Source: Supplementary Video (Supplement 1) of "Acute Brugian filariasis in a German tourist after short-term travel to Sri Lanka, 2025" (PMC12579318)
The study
A case report of a previously healthy middle-aged traveller from Germany who developed swelling of the left leg and tender femoral lymph nodes after a 3-week trip to south-western Sri Lanka with repeated mosquito bites. The authors work through the possible causes with blood counts, serology, ultrasound, blood microscopy and PCR.

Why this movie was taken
It belongs to the blood microscopy, in which fresh samples taken by day and by night were examined for microfilariae (the blood-stage larvae of filarial worms). It shows the patient's blood as an unstained smear under a light microscope, in a single view. There is no dye or fluorescent marker, so the orange-brown colour is not a label. Smears were examined before and after filtration; which kind this is, and the time of day of sampling, are not stated for the movie. A related still image is given as 100× magnification; the movie's own magnification, scale and frame interval are not stated. Many of the file's frames are repeats.

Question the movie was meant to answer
Are there any parasites in this blood sample, and if so, do they move?

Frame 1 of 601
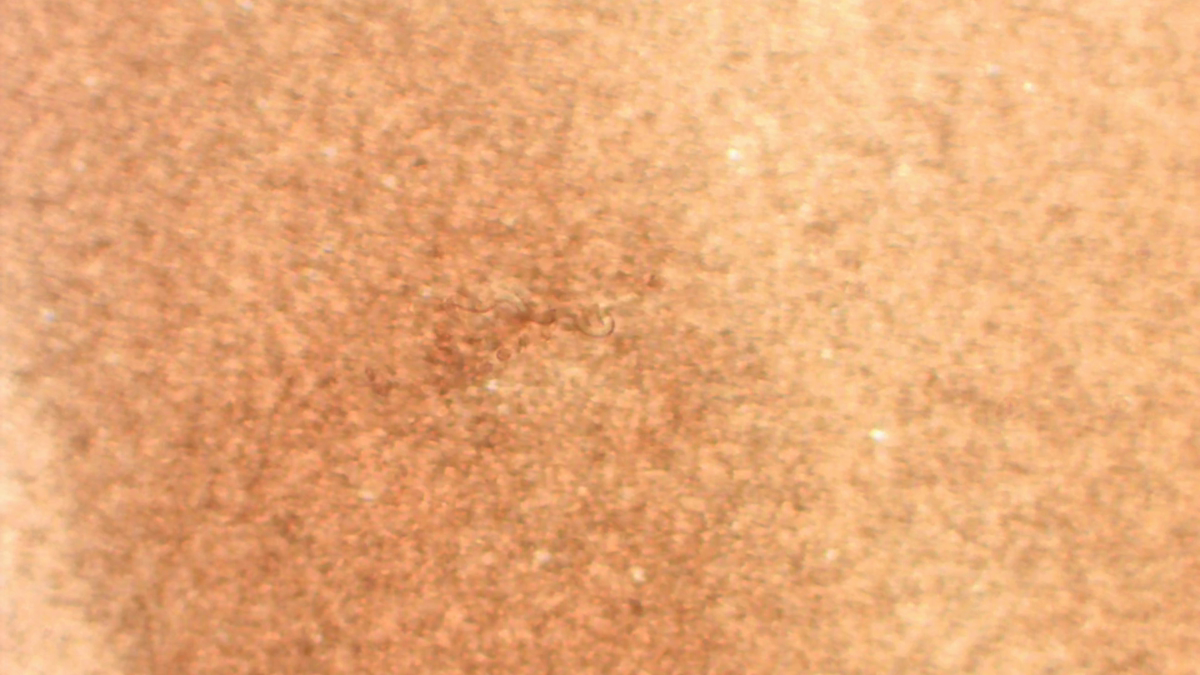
The patient's blood is a dense suspension of red cells, whose haemoglobin gives this unstained preparation its colour, and a slender, wavy body many red-cell diameters long lies among them. It is most likely a microfilaria: it is far longer than any blood cell and thread-thin, with smooth bends and a tightly hooked end. A fibre could look similar in a single image, and the middle of the body is partly hidden by cells, so its full length and even its continuity are uncertain.

In filarial infections generally, adult females living in lymphatics or other tissues release these larvae, which reach the blood and wait there for a biting mosquito. A microfilaria has no circular muscle; its longitudinal muscles contract against a pressurised body cavity and flexible cuticle, so it thrashes by bending. In several species the numbers in peripheral blood rise and fall with the hour, which is why day and night samples were taken.

The movie tests whether this body bends by itself, as a living larva should, or only drifts with the fluid. For now it is held in several curves, with darker, crowded red cells and a few distinct rounded cells beside it. The posture suggests a flexible worm, but one frame cannot show motility, and neither sheath nor tail nuclei can be resolved to name a species.

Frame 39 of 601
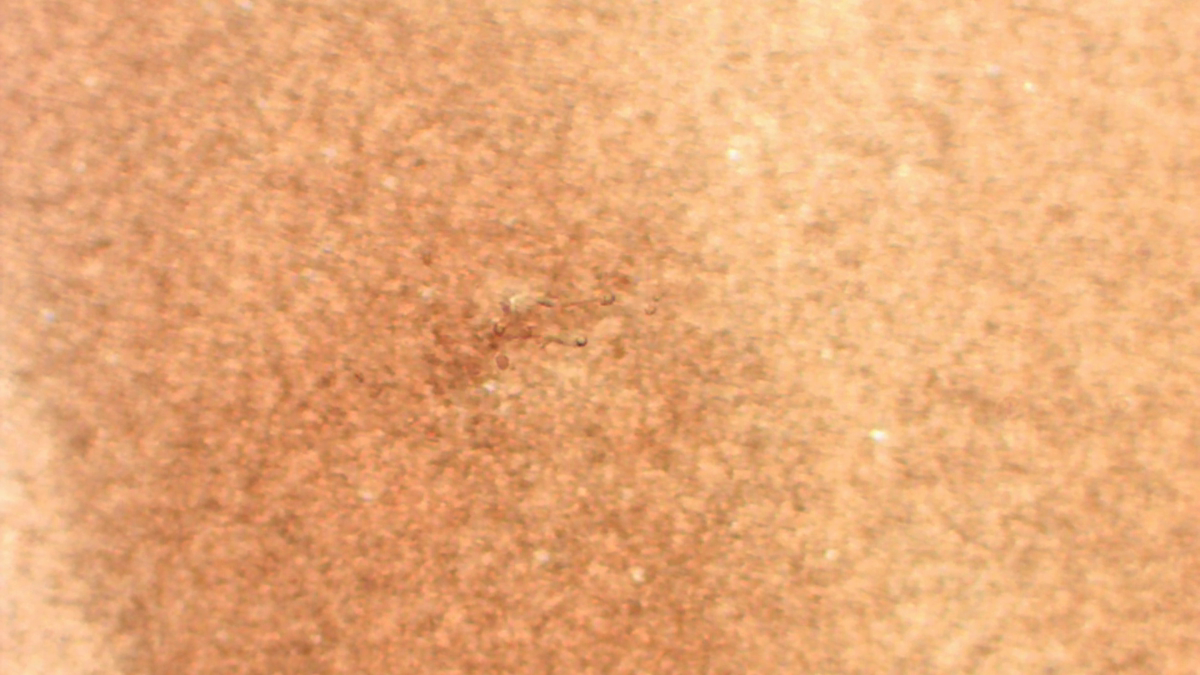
The slender body is bending under its own power, so it is a living microfilaria, and the fibre alternative from the first note no longer fits. Its hooked end gives way to a straighter stretch, then part of the body arcs into a wide loop, and by now two thin strands lie apart, each with a curled tip. The background cells and bright specks farther away hold their places throughout, so neither flow nor stage movement can explain this.

Alternating contraction of longitudinal muscle on opposite sides of the body probably drives these bends. Stretches fade and reappear, most likely because the larva also lashes out of the focal plane. The two strands are probably one worm folded back on itself, though a second larva cannot be excluded.

The red cells right beside it are rearranged, presumably pushed by its strokes, yet the larva stays in the same patch: so far it thrashes without travelling. Its beat rate cannot be given without a frame interval.

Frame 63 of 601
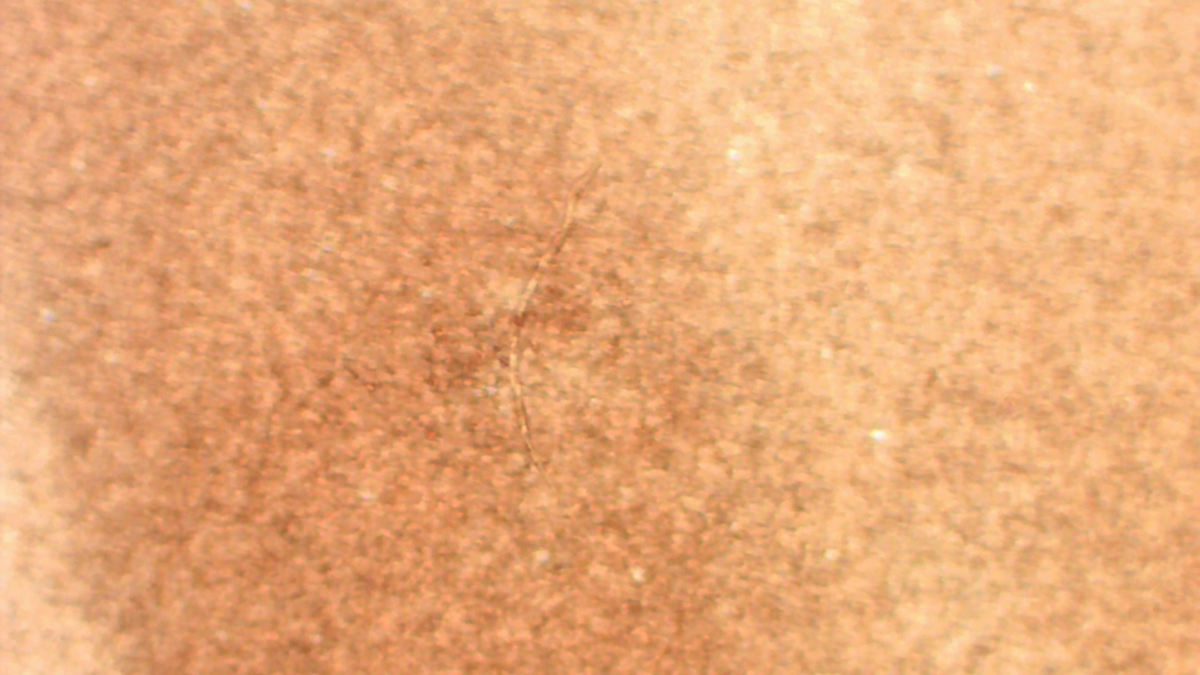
The microfilaria unfolds from a tight double fold to nearly full length, which settles the earlier doubt: the two strands were very probably the two halves of one larva. Its body first twists into small loops, then opens into a C with both ends on the same side, and finally the ends swing apart until one continuous thread with narrow ends crosses the disturbed patch. It is now roughly 30 times as long as the distinct rounded cells are wide; if those are red cells, that is about 0.2 mm, a size that fits a microfilaria but is too rough to name one.

Straightening probably combines release of the muscle on the inner side of the bend, contraction on the opposite side, and recoil of the cuticle around the pressurised body cavity; the movie cannot separate these. Because the middle stays near the same clump of red cells while the ends sweep widely, this is a large change of posture with little net travel.

Where the body looped, a pale area about three times larger than in the first images now lies beside the midbody. It is probably plasma swept free of crowded cells, while distant cells stay put. Neither sheath nor tail nuclei can be resolved, so the species remains open.

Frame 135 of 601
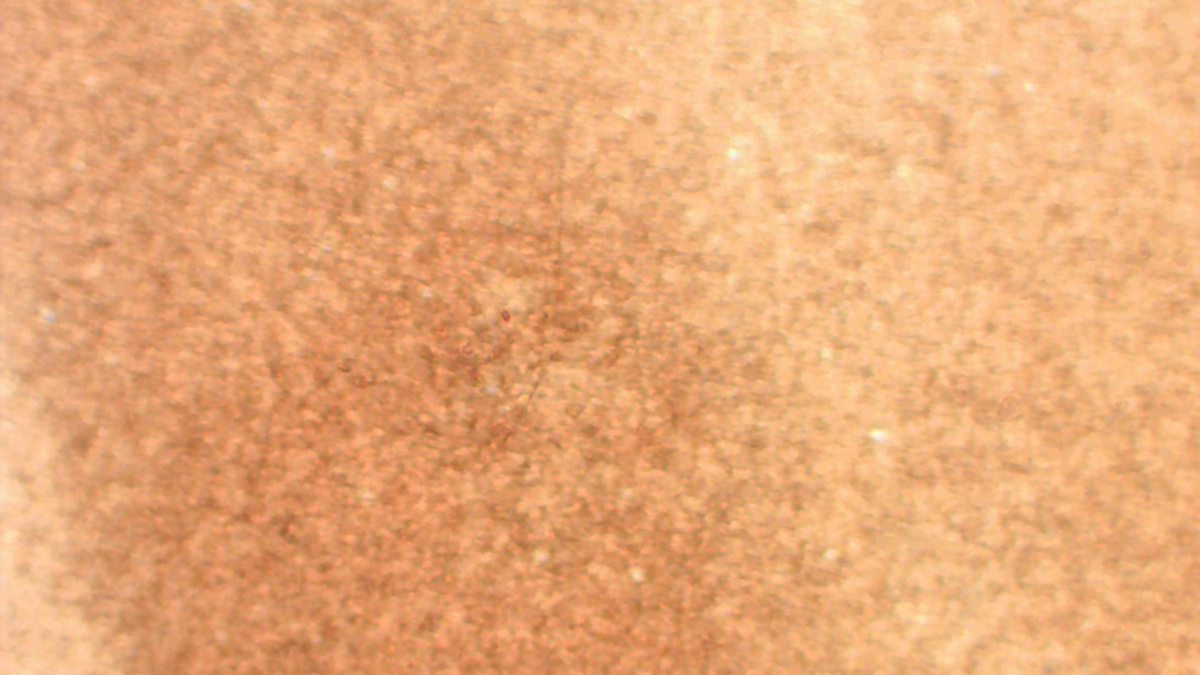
The microfilaria keeps thrashing, but now in shallow strokes from an extended posture rather than by folding up. Its gentle bow first flattens until the body is nearly straight, the lower end briefly hooks, and the bow returns. In the current frame the visible pieces suggest that the body curves the opposite way, with the middle swung across the disturbed patch. This reversal would fit longitudinal muscle on one side relaxing as the other side contracts, although the muscles themselves cannot be seen.

Only thin fragments of the larva are now visible, probably because much of it has tilted out of focus or slipped under cells; it has not shortened or broken. A brief bright stretch at mid-body may likewise be a defocused segment or a plasma gap between displaced cells. A dark rounded cell beside the midbody hardly moves while the larva swings past it, so the strokes still produce little travel.

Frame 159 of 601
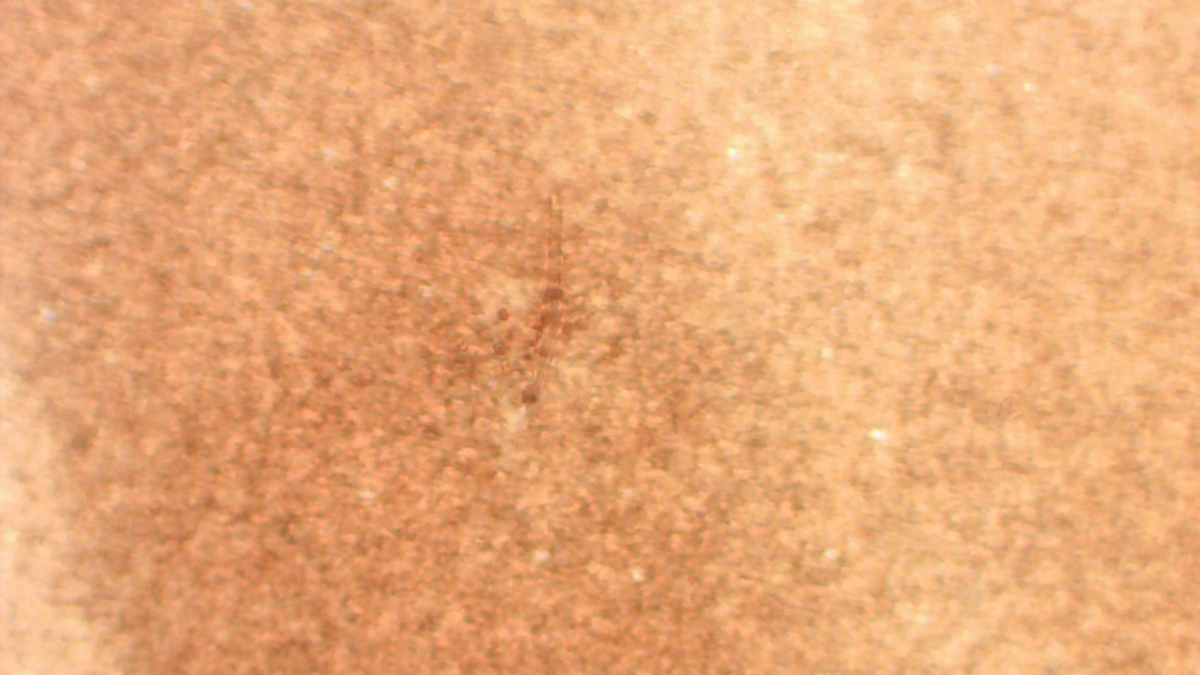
The microfilaria gives up its extended posture and gathers into a much shorter span, but its two ends do not draw in together. Its faint, long line first shifts only slightly. Then the upper reach fades or draws in toward the midbody while the lower end still reaches out to a small dark body. Next the upper reach stretches out again as the lower end drops from view, and finally both visible ends lie closer in, the lower one at a dark rounded body, probably a blood cell. Such a loss of length is more than longitudinal muscle inside a stiff cuticle is likely to give. The larva has more likely begun to fold back on itself, or tilted along the viewing axis.

The upper stretch now shows two parallel edges. These may be two limbs of a fold or the margins of one defocused body, so they are not evidence of a sheath.

Red cells look darker and more crowded along the midbody, and a pale gap, probably plasma, lies just beyond the lower end, suggesting that the strokes displace cells locally. The neighbouring rounded cell barely shifts, so net travel remains small.

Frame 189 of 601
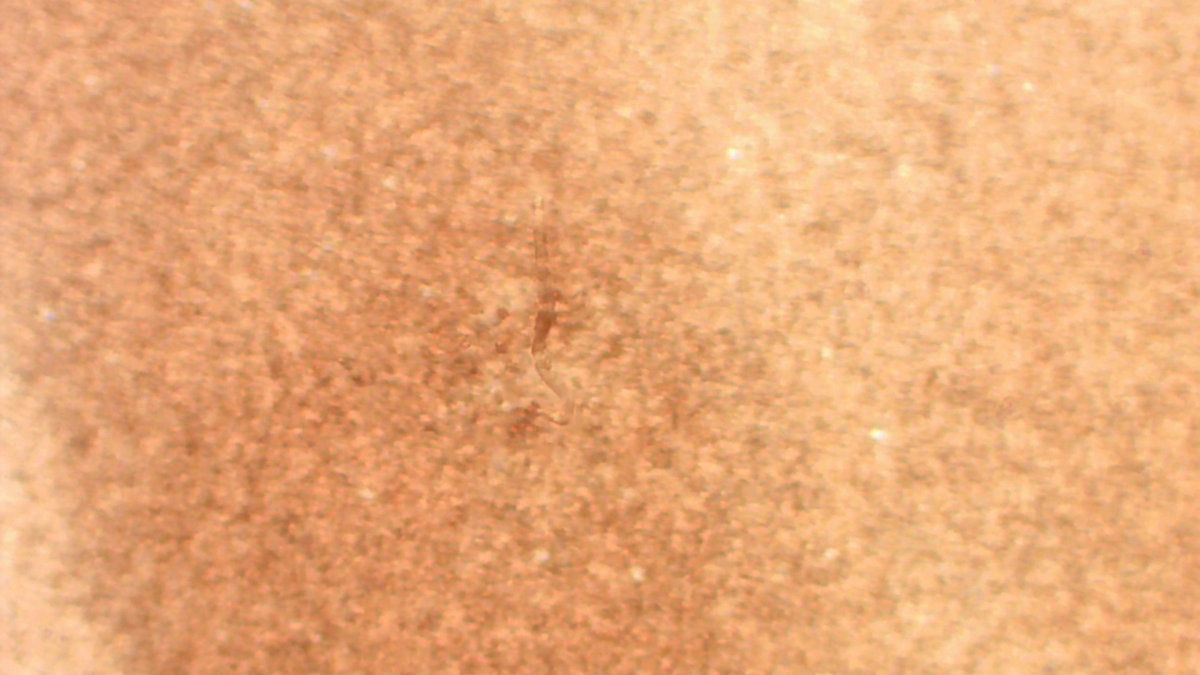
The microfilaria re-extends and then bends mostly in its lower half, so the gathering noted before was brief and not the start of a lasting fold. It first reaches out almost straight, then hooks its lower end, and next kinks sharply at midbody with the lower part swung to one side. Finally that part swings to the opposite side as a U-shaped loop, which opens into the present hook. The upper stretch only tilts, its tip briefly showing as a small dark ring, probably a curled or end-on tip.

This suggests that longitudinal muscle is activated region by region. In other nematodes, motor neurons excite muscle on one side while inhibiting the other; neither is visible here.

The two edges persist along the upper stretch through several postures, favouring the margins of one body over a fold. Red cells clump at midbody and beside the hook, and pale gaps open where the lower half sweeps, so the strokes probably push cells aside. The neighbouring rounded cell stays put, and the larva still makes little headway.

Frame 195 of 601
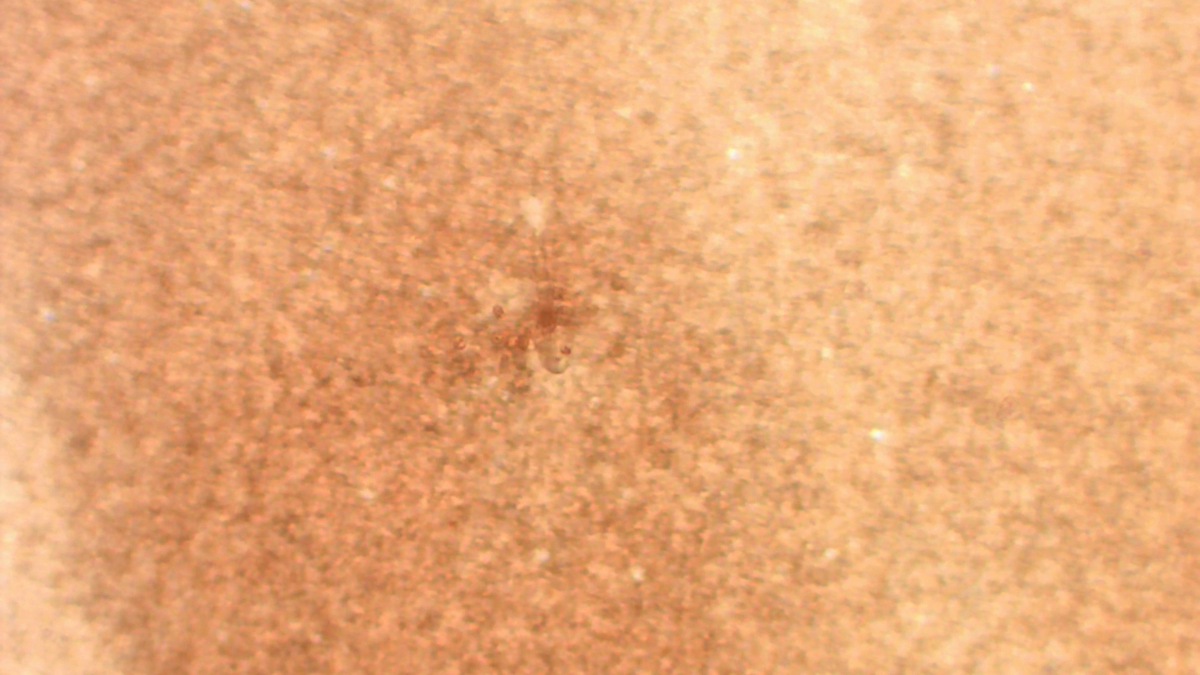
The microfilaria snaps its lower half up into a tight, U-shaped loop just below midbody. The open hook is followed directly by an image in which the long lower reach is gone and only a small rounded bend shows, with what is probably a blood cell at one limb. Strong one-sided contraction of longitudinal muscle could coil this half so tightly, although part of it may also have swung out of focus. It is one of the largest changes of posture between neighbouring distinct images so far. The repeats in the file are copies of one picture, not a pause by the larva, and without an interval the speed cannot be given.

The upper stretch fades too, and a pale patch opens at its far end, either plasma left behind as the body withdraws or a defocused tip. Red cells now darken into a compact knot at midbody and crowd beside the loop, while the cluster near the former hook has dispersed, so the larva is probably dragging and pushing cells as it recoils. The neighbouring rounded cell still holds its place, so this remains thrashing on the spot.

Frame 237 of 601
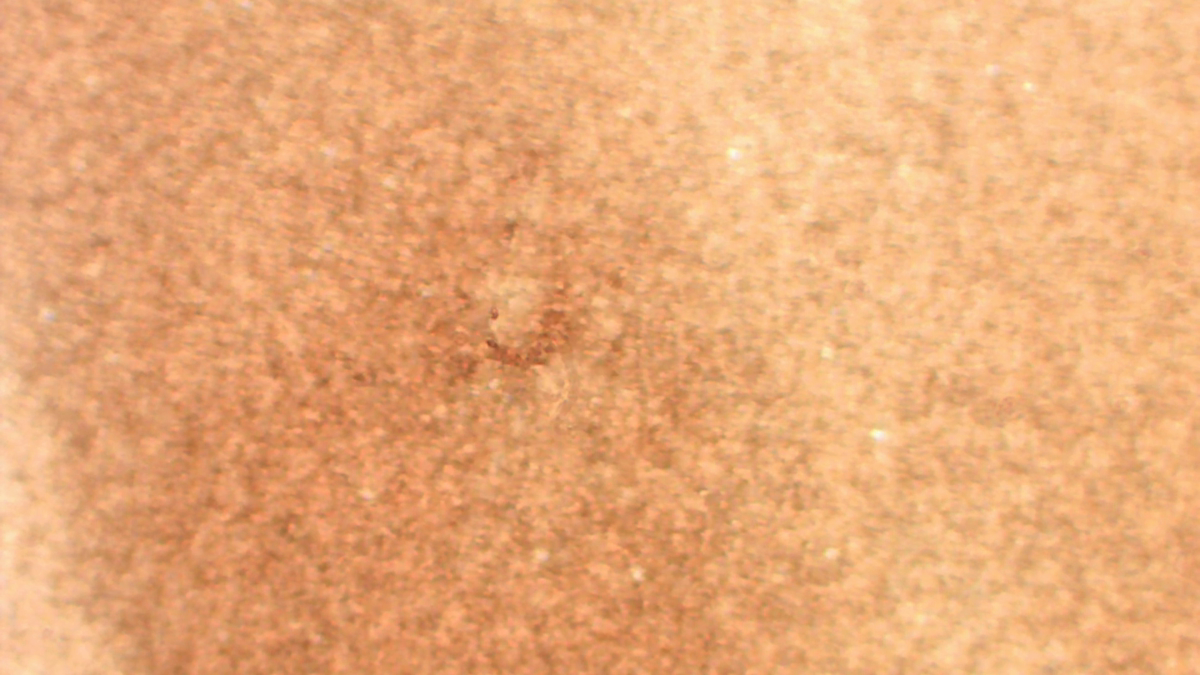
The microfilaria keeps working its lower half while the upper reach stays almost in line, then changes posture so much that most of it is lost from view. The tight loop opens and the lower part swings to one side and then back across; it blurs, reappears as a short hook beside the cell clump, and now shows only as a faint curved thread. The upper stretch bows slightly, then vanishes, and the pale patch at its far end loses its clear outline. That patch had stayed through several strokes, so it probably marked the larva's defocused tip or a plasma pocket held open by it.

Red cells at midbody are squeezed into a knot, spread, packed again, and finally left as a crescent around a pale clearing. A smaller pale area had lain beside the midbody ever since the larva unfolded, and the knot had partly covered it. The clearing is therefore more likely the same plasma gap, uncovered and widened as the cells were pushed away, although a body loop just out of focus could add to it. Because the clump changes shape so readily, its cells seem only loosely held together. The neighbouring rounded cell barely shifts, so thrashing still brings no clear travel.

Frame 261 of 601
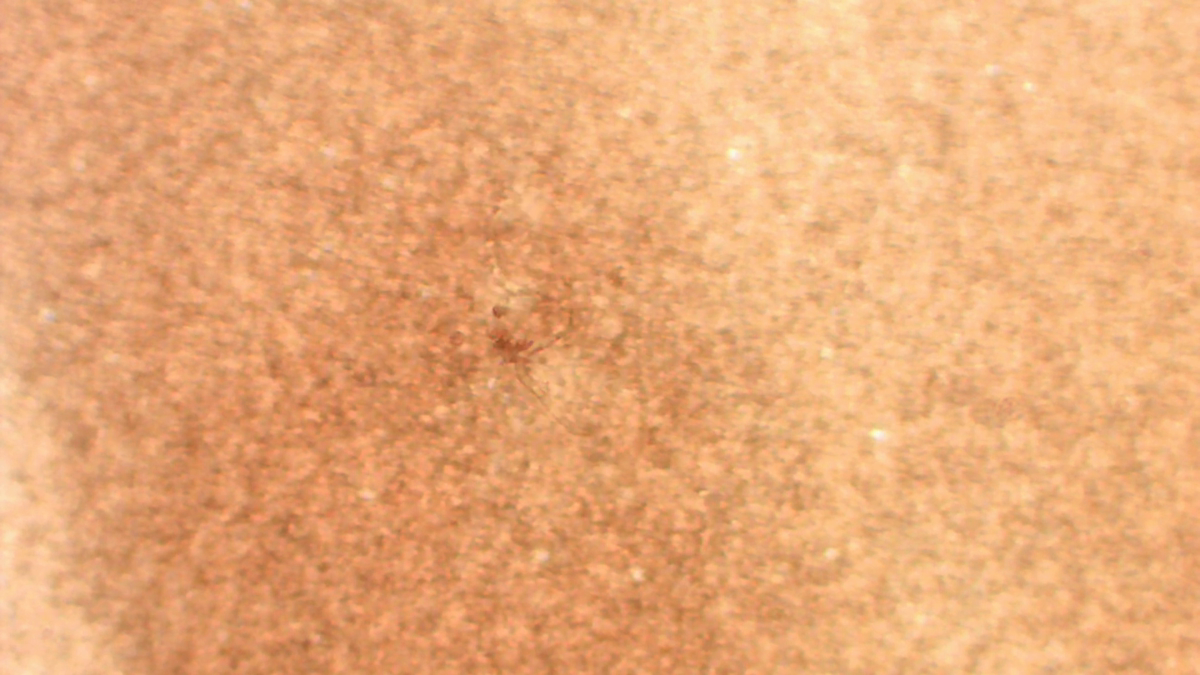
The microfilaria comes back into view and runs its lower half through another series of bends, so its disappearance was a matter of posture or focus, not a halt. Its upper stretch reappears, bowed around the pale clearing, while the lower part hangs nearly straight. That part then hooks into a narrow hairpin, opens into a broad round loop, and finally reaches out obliquely. Longitudinal muscle is probably tightening and releasing the bend in turn; a thin strand beside the clump could be another stretch of the same body.

The clearing outlasts several of these postures, which again favours a plasma gap swept free of cells over a defocused loop. It narrows only when the cells bunch. The crescent of cells strings out into separate dark cells along the midbody, then bunches again, supporting loose contact. Their repeated return could reflect weak sticking to the larva or simple trapping by its strokes. The neighbouring rounded cell barely moves, and the larva still thrashes in place.

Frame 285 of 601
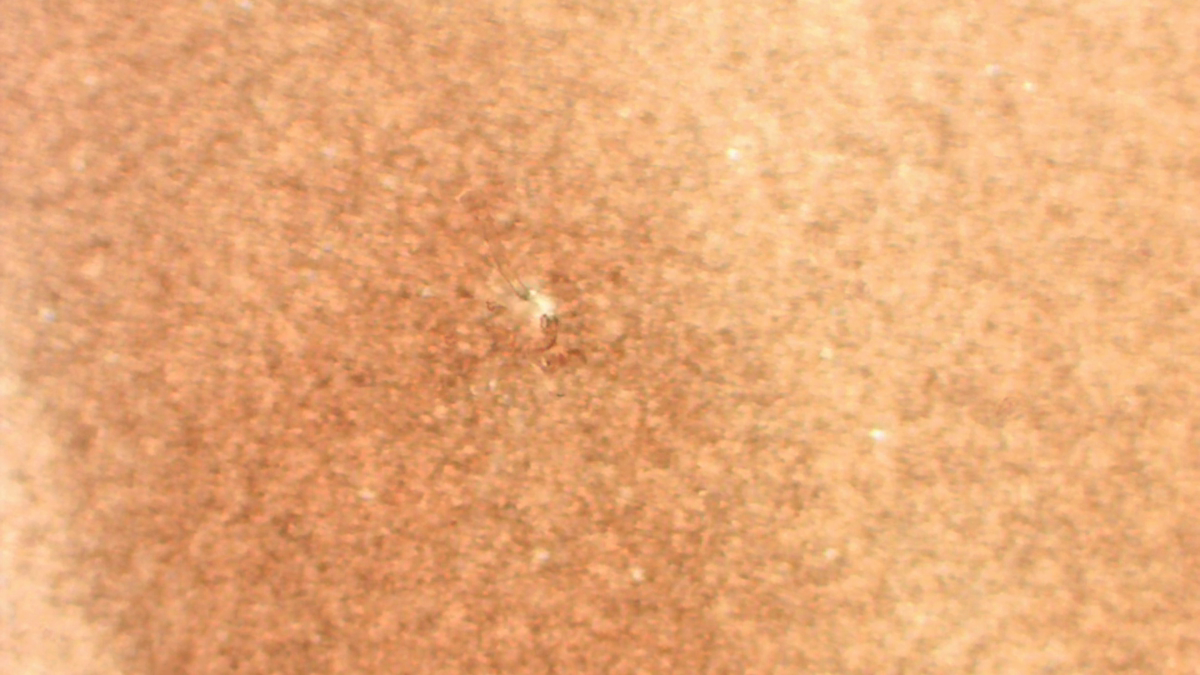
The microfilaria swings its lower half across to the other side, curls and extends it, then draws it up close to midbody. First the upper reach arcs while the lower part straightens; next the lower end closes into a narrow loop, stretches out obliquely with a small curled tip, and finally recoils into a tight loop. One-sided contraction of longitudinal muscle, then its release, probably drives each bend and recovery.

The dark knot of red cells first strings out and thins, then dark cells line the extended lower body, and some bunch below the new loop. That they follow the body modestly favours weak sticking, though its strokes could also sweep or trap them.

The pale clearing abruptly brightens and shifts to lie in line with the body. It may be more completely cleared plasma, but a tilted segment refracting light is now equally plausible, weakening my earlier preference. The neighbouring rounded cell fades in the current frame with little clear displacement, and the larva stays within the same patch.

